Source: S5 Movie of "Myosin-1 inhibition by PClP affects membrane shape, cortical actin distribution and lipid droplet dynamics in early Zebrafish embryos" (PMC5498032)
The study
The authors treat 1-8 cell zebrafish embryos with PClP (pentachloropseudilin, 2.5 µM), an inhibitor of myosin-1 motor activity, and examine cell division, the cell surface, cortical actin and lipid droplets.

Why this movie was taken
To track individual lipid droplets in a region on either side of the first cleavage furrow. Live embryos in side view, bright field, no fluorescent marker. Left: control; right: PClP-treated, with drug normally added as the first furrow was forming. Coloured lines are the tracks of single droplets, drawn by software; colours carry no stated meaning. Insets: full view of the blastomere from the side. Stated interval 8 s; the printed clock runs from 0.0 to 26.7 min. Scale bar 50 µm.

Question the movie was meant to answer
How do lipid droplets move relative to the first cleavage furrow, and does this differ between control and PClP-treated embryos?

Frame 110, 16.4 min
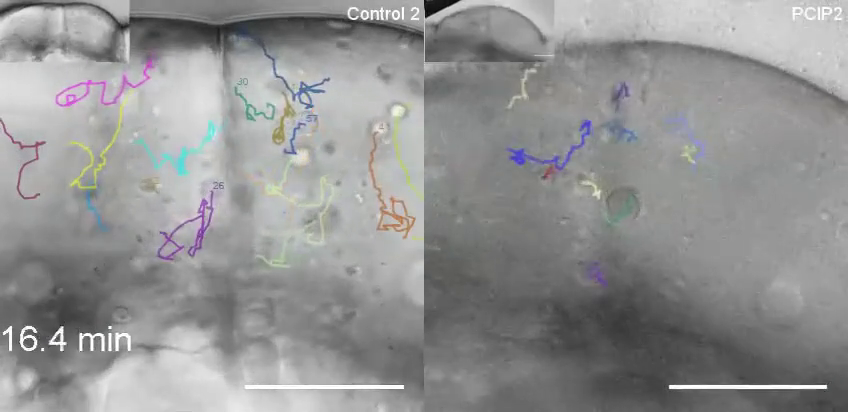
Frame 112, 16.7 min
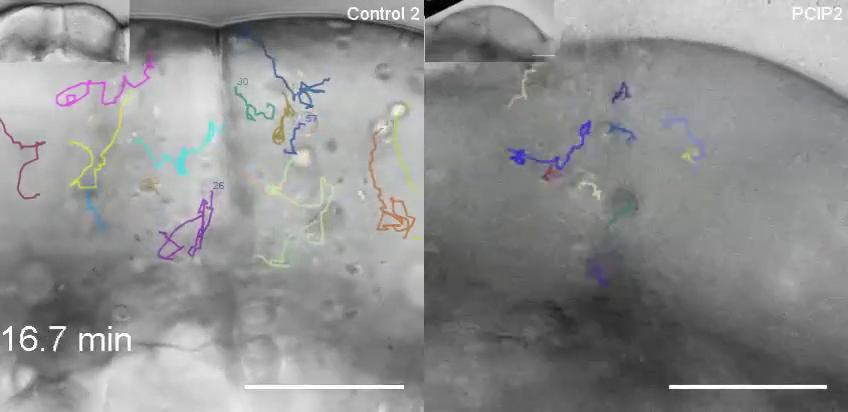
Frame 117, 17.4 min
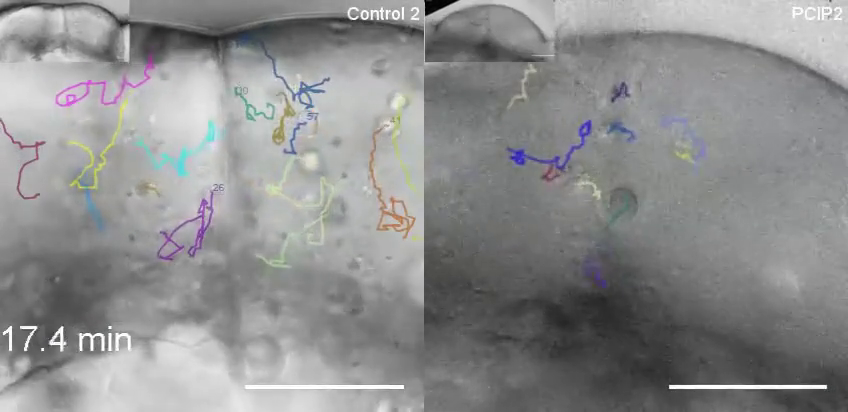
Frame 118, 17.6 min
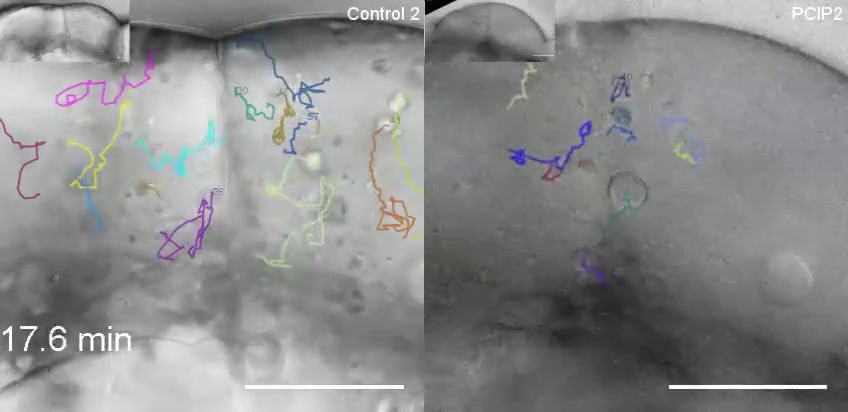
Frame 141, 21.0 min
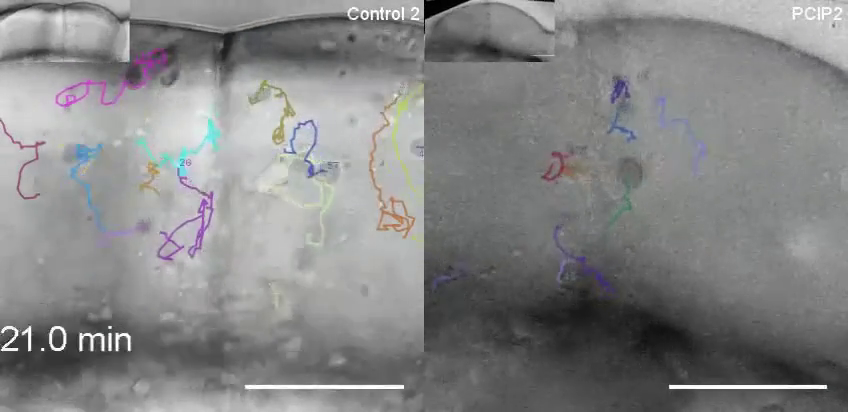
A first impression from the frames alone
Ordered relaxation in the control: yolk border turns first, then the notch, then droplets wake. Seen: the yolk border stops rising at about 17.6 min and sinks about 18 µm in roughly 2.4 min. The notch is deepest slightly later (about 18.2 min). Droplet 26 leaves its resting place mainly from 18.8 min, and jostling nearly doubles. Inference: the order suggests mechanical relaxation starting on the yolk side and reaching the surface, or one cell-cycle signal acting with different delays. Droplet mobilisation may be a consequence of softening or flow rather than a direct motor switch. Zebrafish droplets are known to alternate active and inactive states, but this order is not in the background.

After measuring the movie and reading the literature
Droplets wake as the embryo's yolk border sinks
In one untreated fish embryo the yolk border sinks, the first cleavage notch deepens and the fat droplets start moving within a few minutes of each other, but timing here and in other controls does not show that the yolk leads.

First, what failed or could not be run. No second control allowed the full order to be tested; the one partial test came out reversed; there is no chromatin marker, so cell-cycle phase and mechanism are untested.

Between cleavages the zebrafish blastodisc changes shape, and its lipid droplets alternate between quiet and mobile states. In one control embryo the reader saw the yolk border turn, then the furrow notch, then the droplets wake, and suggested relaxation starting at the yolk.

The components are real. The yolk border peaks at frames 113-119 and sinks 17-20 µm in 2.4 min; the notch is locally deepest at frame 124, although it was deeper still near frames 25 and 47. Droplets pass from riding together in a coherent upward drift to independent jostling.

The order is not secure. The notch starts deepening at about frame 103-106 and is half deepened at 115. Pattern correlation after drift removal starts to fall at about frame 111 and is half lost at 118 (117.5-119.5); onset precedes frame 118 in 20 of 26 blocks. On the other side, only 8 of 26 blocks have their midpoint before 118, so a small yolk lead, up to about 45 s, is not excluded. Injected late steps were recovered, so a long lag would have been seen. Droplet 26 was a late example: other tracks lengthen from frames 117-120. Depth gives no consistent direction: upward flow stops surface-first, decorrelation runs slightly deep-first.

Elsewhere, loss of coherence appears in 3 of 3 control panels measured. In S4 it precedes sinking in 19 of 19 scorable blocks, by about 7 min. In S6 it occurs with no notch deepening. The S4 PClP panel does not drop with its control, which argues against compression, though its blebbistatin panel does dip.

The best explanation, inferred, is one cell-cycle change in cytoplasmic stiffness read out with different delays. PMC12916326 reports stiffening in interphase and fluidization in M phase with faster band ingression; PMC4650301 describes the droplet states. The source paper plots the wake-up in S7A and, implicitly, the rise and fall in S6C. The S4 and S6 results also fit independent processes, and embryo roll may contribute.

Verdict: known ingredients, an unproven sequence, low interest. A decisive test needs yolk height, notch depth and drift-corrected droplet motion with labelled chromatin, over several embryos and cycles.

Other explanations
1. Relaxation starts at the yolk and spreads to the surface, about 8%. For: decorrelation midpoint deep-first by 2.5 frames (0.0-9.5), 18 of 26 blocks have midpoints at or after frame 118, and notch maximum follows the yolk turn. Against: notch onset and half-depth are earlier or simultaneous, upper flow stops first, onset before 118 in 20 of 26 blocks, and S4 is reversed in 19 of 19 blocks. Flow reversal in S4 is only a proxy for the yolk border.
2. Independent processes on similar clocks (third-furrow formation reshaping the blastodisc; droplet active/inactive cycle), about 17%. For: S6 wakes without a notch; S4 lag is about 7 min against about 0 in the main movie; notch depth peaked twice earlier. Against: the known coupling of both to cleavage.
3. Embryo roll, focus or registration as the main cause of the shape changes, about 15%. For: stabilisation borders in S6 and in the treated panel; shifting shade bands. Against: notch, yolk and local correlation change at different rates, which translation alone cannot give; out-of-plane roll is not excluded.
4. Codec artefact, under 5%. Against: S4 PClP panel stays near 0.9 at frames 62-76 while the control falls in the same file. Not decisive in the main movie: its PClP panel is too noisy (0.22-0.79), and the S4 blebbistatin panel also dips near frames 60-72.

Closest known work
PMC12916326 (opened, passages): nearest for mechanism. Zebrafish cytoplasm stiffens in interphase and fluidizes in M phase; ingression of the first band speeds up from 2.71 to 9.88 µm/min. Same: embryo stage and the softening-ingression link. Differs: direct rheology; no droplet wake-up or yolk-border timing in the passages read.
PMC4650301 (opened, passages): nearest for droplets. Active and inactive states weakly coupled to cleavage; remodelling stops just before furrow formation and resumes after completion; warns that blastodisc deformation corrupts speed estimates. Differs: no yolk-border or notch timing in the passages read.
PMC13640693 (opened, passages): preprint, locally fluidized gel-like cytoplasm in Xenopus and medaka.
PMC5498032 (source): wake-up plotted in S7A.
Left as new: only the minute-scale timing of yolk turn and notch against wake-up in one embryo.

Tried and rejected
Automatic yolk-edge detection failed at the time text and scale bar; replaced by continuity tracking. Raw frame difference is contaminated by keyframes and drift. Track-overlay growth is noisy and used qualitatively. Flow sign after frame 120 is unreliable. Notch in S4 could not be followed: the surface reaches the top edge of the frame. S1 surface tracking failed after about frame 70 and its yolk border, though visible, was not timed against droplets at 24 s. S6 has no yolk border. A surface-to-yolk order, suggested in my first draft from flow, was dropped because decorrelation runs the other way. Searches on yolk-border oscillation and blastoderm fluidization gave no closer paper than those named.

